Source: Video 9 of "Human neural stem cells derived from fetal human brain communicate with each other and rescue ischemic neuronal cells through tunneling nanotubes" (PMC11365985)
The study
The authors grow non-immortalized human neural stem cells (hNSCs) from fetal brain, alone or with neuron-like differentiated SH-SY5Y cells, and ask how the cells communicate, with attention to tunneling nanotubes (thin F-actin-containing membrane bridges between distant cells) and to mitochondria.

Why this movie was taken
It belongs to a group (Videos 8-10) on living hNSC-hNSC co-cultures in direct contact, on Cultrex-coated glass. Donor hNSCs were loaded with a MitoTracker dye that depends on mitochondrial membrane potential (red; the legend says Deep Red), washed, then mixed with acceptor hNSCs whose membranes were labelled with DiO (green). Red and green overlap looks yellow. The single panel appears to overlay fluorescence on a grey transmitted-light image. Time-lapse on a widefield Biostation IM-Q at 37 °C. The printed clock runs 00:00 to 34:45, units not given; probably min:s, about 15 s per frame. No scale bar in the frames.

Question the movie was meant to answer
What happens over time to the MitoTracker signal, and to any thin processes between donor and acceptor cells?

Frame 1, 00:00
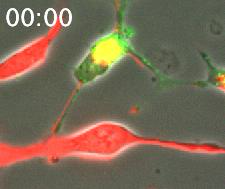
Human neural stem cells from fetal brain are bipolar or multipolar cells whose processes carry mitochondria along microtubules and let them touch their neighbours. Some cells are also linked by tunneling nanotubes, F-actin-containing bridges that in other systems can pass organelles between cytoplasms. The donors were loaded with MitoTracker, which polarized mitochondria accumulate, while DiO marks acceptor membranes, so the experiment asks whether donor mitochondrial signal enters acceptors through such links.

Two spindle-shaped donors are well spread and heavily loaded, with MitoTracker signal too saturated to resolve single mitochondria. Between them sits an acceptor whose DiO is concentrated at one end of the soma, probably in internalized membrane, and whose branched processes reach toward another DiO-labelled cell. From its opposite end, a thin, straight process already meets the lower donor, carrying both labels; their side-by-side offset recurs on the other processes, so it probably reflects channel misalignment rather than two parallel bridges.

The acceptor soma also shows strong MitoTracker overlap. Transfer before filming could explain this, but so could leaked dye or DiO bleed-through. One frame cannot show whether the process is open-ended, which cell built it, or whether anything is moving along it.

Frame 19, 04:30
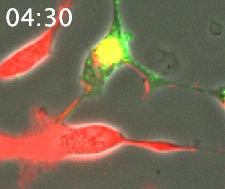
The lower donor is probably migrating. Its trailing process withdraws, leaving a thin thread that looks like a retraction fibre, while its soma shifts toward the opposite end. Thin ruffling lamellae, probably driven by branched actin, unfold first on the flank beside the bridge, from about 01:30, and soon afterwards on the opposite flank. The acceptor's lower end also advances, so the bridge shortens yet stays straight, consistent with tension and maintained attachment.

Within the bridge, a dense MitoTracker segment appears at the donor end around 03:00 and reaches farther toward the acceptor by 04:30, while another spot gathers where the bridge meets the acceptor. Labels now separate along the bridge's length, which misalignment alone cannot explain. Donor mitochondria may be entering, but the donor's base may also be extending along the bridge, or acceptor mitochondria may be moving; entry into the soma is not shown.

The acceptor also takes back much of a side branch. This branch of its other process ends in a MitoTracker-positive bulb that stays nearly in place until about 03:00, then is pulled in between 03:15 and 03:45. Meanwhile a MitoTracker-positive strand, probably mitochondria, extends from the parent process into the branch and meets the incoming bulb, showing that labelled organelles travel within this cell independently of the bridge.

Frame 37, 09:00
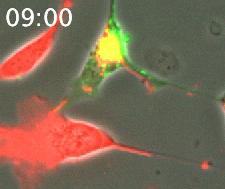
The lower donor is pulling in its rear while its front stays protrusive. The swelling in its trailing process merges toward the soma by about 06:45, leaving a taut tail and a long retraction fibre. A MitoTracker-positive bead on that fibre, probably trapped mitochondria, drifts toward the cell, suggesting the distal fibre is yielding or sliding. The flank lamella beside the bridge widens into a thin sheet.

The bridge shortens further, largely because the acceptor's lower end extends into a DiO-labelled cone around its base. The MitoTracker segment inside it shuttles. From about 05:45 it begins to part from the donor, and by 06:30 to 07:15 a gap spanned by DiO-labelled process separates the two while the segment's other end joins the spot at the acceptor's base. By 07:45 it has left that spot and abuts the donor again. Such two-way travel fits motor-driven mitochondria inside a DiO-positive process, but leaves no net transfer, and these mitochondria could be the acceptor's own. The spot at the base barely moves; it lies inside the acceptor mainly because the acceptor's edge advanced past it.

The acceptor's side branch also withdraws toward its parent process, its mitochondrial signal compacting with it.

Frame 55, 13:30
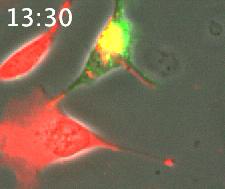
The acceptor loses one of its anchors. By 09:30 MitoTracker-positive material from the absorbed side branch lies along its process toward the other DiO-labelled cell. That process is still continuous at 09:45, but one frame later, at 10:00, only a stub remains and that neighbour's edge has gone too. The stub then shortens only slowly, so the recoil took no more than about 15 s if the clock is min:s, as expected when adhesion fails under tension.

The soma then shifts toward its opposite process, and from about 12:00 the cone at the bridge narrows into a thin, straight strand. The donor flank is drawn to a point facing it, so the contact probably bears tension. MitoTracker-rich donor cytoplasm meets DiO-labelled acceptor process almost end to end, which favours two apposed protrusions, though an open connection is not excluded.

The spot in the cone moves back with the acceptor, so it probably belongs to that cytoplasm now; its origin remains unknown. The gap between it and the donor signal widens, giving no evidence of transfer here.

The donor keeps retracting its tail, and the bead follows it inward, fastest between 10:15 and 11:30.

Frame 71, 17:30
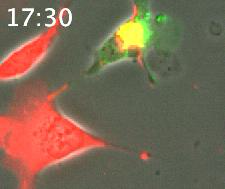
The acceptor pulls away from the donor and draws their connection out into a fine thread without breaking it. Its cone retracts with the soma while the strand thins and carries only sparse DiO. In this overlay the thread almost vanishes by 17:30 between the acceptor's tapered tip and the donor's stub, but the separate fluorescence and transmitted-light recordings of the same cells (Videos 8 and 10) still show it running from one to the other. The stub stays straight, as expected under tension, and keeps some DiO overlap, possibly acceptor membrane lying on or in it.

The spot in the cone stays with the acceptor and fades after 16:15, perhaps by dispersing or leaving focus. No MitoTracker is seen crossing.

On the acceptor's far side, a dim, rounded DiO-labelled area expands from about 14:00, probably a thin lamella or large bleb, and a bright DiO vesicle lies beside it by 17:30. The side stub pivots around a nearly fixed tip, so it is still anchored; its MitoTracker signal withdraws toward the soma. The donor's bead continues inward, faster again after 16:45.

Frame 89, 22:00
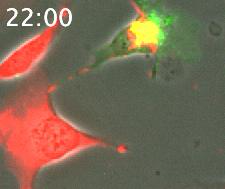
The stretched connection persists, and MitoTracker-positive material now moves along it toward the acceptor. The signal in the donor's stub lengthens by 19:00, then splits near 20:45. One part stays at the donor's base while the other advances to the acceptor's cone by 22:00, with a small bead between them. The cone's tip does not advance over this time, so here the material itself moved. This is the clearest evidence so far for movement from the donor's side to the acceptor, perhaps by motor transport. However, the stub and thread carry DiO throughout, and the moving packets sit in DiO-positive swellings. The acceptor could therefore be reeling in its own process with its own mitochondria, or sliding the thread, and entry into its soma is not shown.

Meanwhile, the acceptor's far-side DiO area spreads into a broad sheet and the soma shifts toward it, favouring a leading lamella over a bleb. Its side stub shortens, and the donor's bead continues inward, more slowly after about 19:00.

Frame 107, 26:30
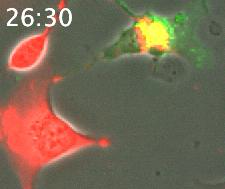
The acceptor's cone withdraws from the donor, and the MitoTracker spots on the bridge travel after it. From 22:45 to about 25:45 the leading spot advances at roughly the cone's own pace, closing the last of the gap, and by 26:00 to 26:30 it has merged with the cone's margin, where weak signal remains. The trailing spot follows, slows and still sits on the thread at 26:30. Material has therefore reached the acceptor's process, but moving in step with the cone suggests that the acceptor is hauling in the thread with its contents as much as motors are carrying them, and none is seen entering the soma. The donor's stub stays a compact bead, shifting slightly toward the acceptor as though pulled by the intact thread.

The other donor contracts from a spindle into a compact teardrop. Its lower end pulls in, fastest after 23:30, while a thin process holds the opposite end, and the brighter phase halo suggests a thicker cell. Actomyosin-driven retraction is likely; pre-mitotic rounding is possible, but no division is seen.

The acceptor keeps moving toward its lamella, where DiO puncta appear. MitoTracker signal drains from its upper process into the soma, leaving DiO-labelled membrane. The lower donor's bead nears its shortened tail.

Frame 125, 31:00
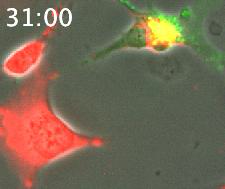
The acceptor is elongating in two directions. Its soma and DiO-labelled lamella move farther from the donors, while its cone, which had been withdrawing, lengthens along the thread from about 28:00 and narrows into a slender process. Soma traction could thin this process, but the tip's advance suggests renewed protrusion or membrane flow along the thread.

The trailing MitoTracker spot barely moves until 28:00, then advances toward the acceptor as the acceptor's tip grows toward it, and the two have met by about 29:15. Weak signal then lies within the process and fades by 31:00. This probably incorporates the spot into the acceptor's process, but nothing is seen entering the soma. The donor's stub dims sharply between 27:45 and 28:45, without a matching packet travelling across. The lower donor's tail bead keeps its brightness, so a general focus shift is unlikely, while local dispersal or depolarization competes with export. By 31:00 the thread is too faint to follow in this overlay, but Videos 8 and 10 of the same cells still show it.

The other donor reverses. Its soma, drawn toward the anchored process until about 27:00 to 28:30, now slides back the other way, and the neck of that process thins and becomes beaded. This argues against pre-mitotic rounding and suggests alternating traction rather than steady migration. The lower donor's tail and bead retract together.

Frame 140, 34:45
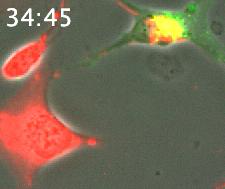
The acceptor now sends MitoTracker-positive organelles outward along its own processes. In the upper process, largely drained earlier, signal lengthens near the soma from about 31:00, and by 34:45 a long segment lies beyond a gap from the soma, consistent with mitochondria moving on microtubules. Signal in the process facing the donor also sharpens into an elongated segment from 33:00. This could be material picked up from the thread, but it could equally have come from the soma, where labelled material sits at the process base at 32:15.

That process thins while its tip nearly holds position, suggesting it remains anchored. The donor's stub condenses into a bead set slightly farther from its own flank. Faint DiO reaches part of the way toward it in this overlay, and the separate recordings of the same cells (Videos 8 and 10) show the thread still joining the two at 34:45. Nothing is seen crossing.

The other donor's soma lengthens back toward a spindle and pulls farther from its beaded process, so its rounding was temporary and not a prelude to division within this movie. The lower donor retracts slowly. The movie thus ends with the connection intact and transfer plausible, but entry into the acceptor soma undemonstrated.

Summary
Human neural stem cells migrate by extending processes, anchoring them and pulling their somas along, and contacts with neighbours are stretched in the process. At 00:00 a DiO-labelled acceptor, already MitoTracker-positive, is joined to a MitoTracker-loaded donor by a thin straight process carrying both labels. Until about 09:00 the donor retracts its tail and spreads lamellae while the acceptor advances, so the bridge shortens. A MitoTracker segment inside it parts from the donor, touches the acceptor's spot at about 07:00 and returns by 07:45. Between 09:45 and 10:00 the acceptor loses its process toward another DiO-labelled cell. From about 12:00 its cone narrows, and its soma later moves toward a new DiO-labelled lamella, seen from about 14:00. The bridge is drawn into a thread that becomes very faint here at 17:30 and 31:00 but stays unbroken to the end in the separate recordings of the same cells (Videos 8 and 10). MitoTracker-positive spots move along it toward the acceptor; the leading one joins the cone by about 26:00 and the trailing one meets the acceptor's tip by about 29:15, after which both fade. Finally, MitoTracker signal extends into the acceptor's processes. The other donor contracts from about 22:00, then reverses and lengthens again.

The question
The movie answers it partly. It clearly shows a thin connection being shortened, stretched and thinned, with MitoTracker-positive material inside (00:00, 09:00, 17:30, 26:30). Between 20:45 and 22:00 some of that material advances along the thread while the acceptor's tip does not, the best evidence for movement from donor side to acceptor; later it moves in step with the withdrawing cone. It reaches the acceptor's process, but entry into the soma is never shown. The soma is MitoTracker-positive at 00:00, so its later signal cannot count as gain, and the segment in its process at 34:45 could have come from the soma. The thread carries DiO along its length and the early segment shuttled both ways, so these could be the acceptor's own mitochondria. The dye is also an imperfect tag: in other co-cultures MitoTracker signal passes between cells without mitochondria (PMC13030966), and even from red blood cells (PMC10917768). Bleed-through and depolarization remain possible. F-actin, open-endedness and whether the bridge clears the substrate, all needed to call it a tunneling nanotube, are untested.

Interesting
1. The lower donor retrieves a MitoTracker-positive bead along its retraction fibre, from far behind the cell at 09:00 to beside its tail by 26:30. In other migrating cells, migrasomes on such fibres can discard damaged mitochondria (PMC9023195); here the cell probably salvages them. Retrieval is clear, mitochondrial content likely. Matrix-targeted fluorescent protein and a migrasome marker such as TSPAN4 would test this.

2. The acceptor spreads a new lamella about four minutes after losing its process toward the DiO-labelled neighbour. In neutrophils, membrane tension limits actin assembly (PMC4900667), so release of tension may have let Rac-driven protrusion reorient. The sequence is clear, the causation a guess; laser-cutting single processes with a Rac biosensor would test it.

3. MitoTracker spots first move on their own along the thread, then travel at about the pace of the acceptor's withdrawing cone, within DiO-positive swellings. The acceptor may be reeling in its own membrane and organelles rather than receiving the donor's. The shared pace is clear, the cause a guess; a matrix protein photoactivated only in the donor, with bleached marks on the thread membrane, would separate transport from reeling.

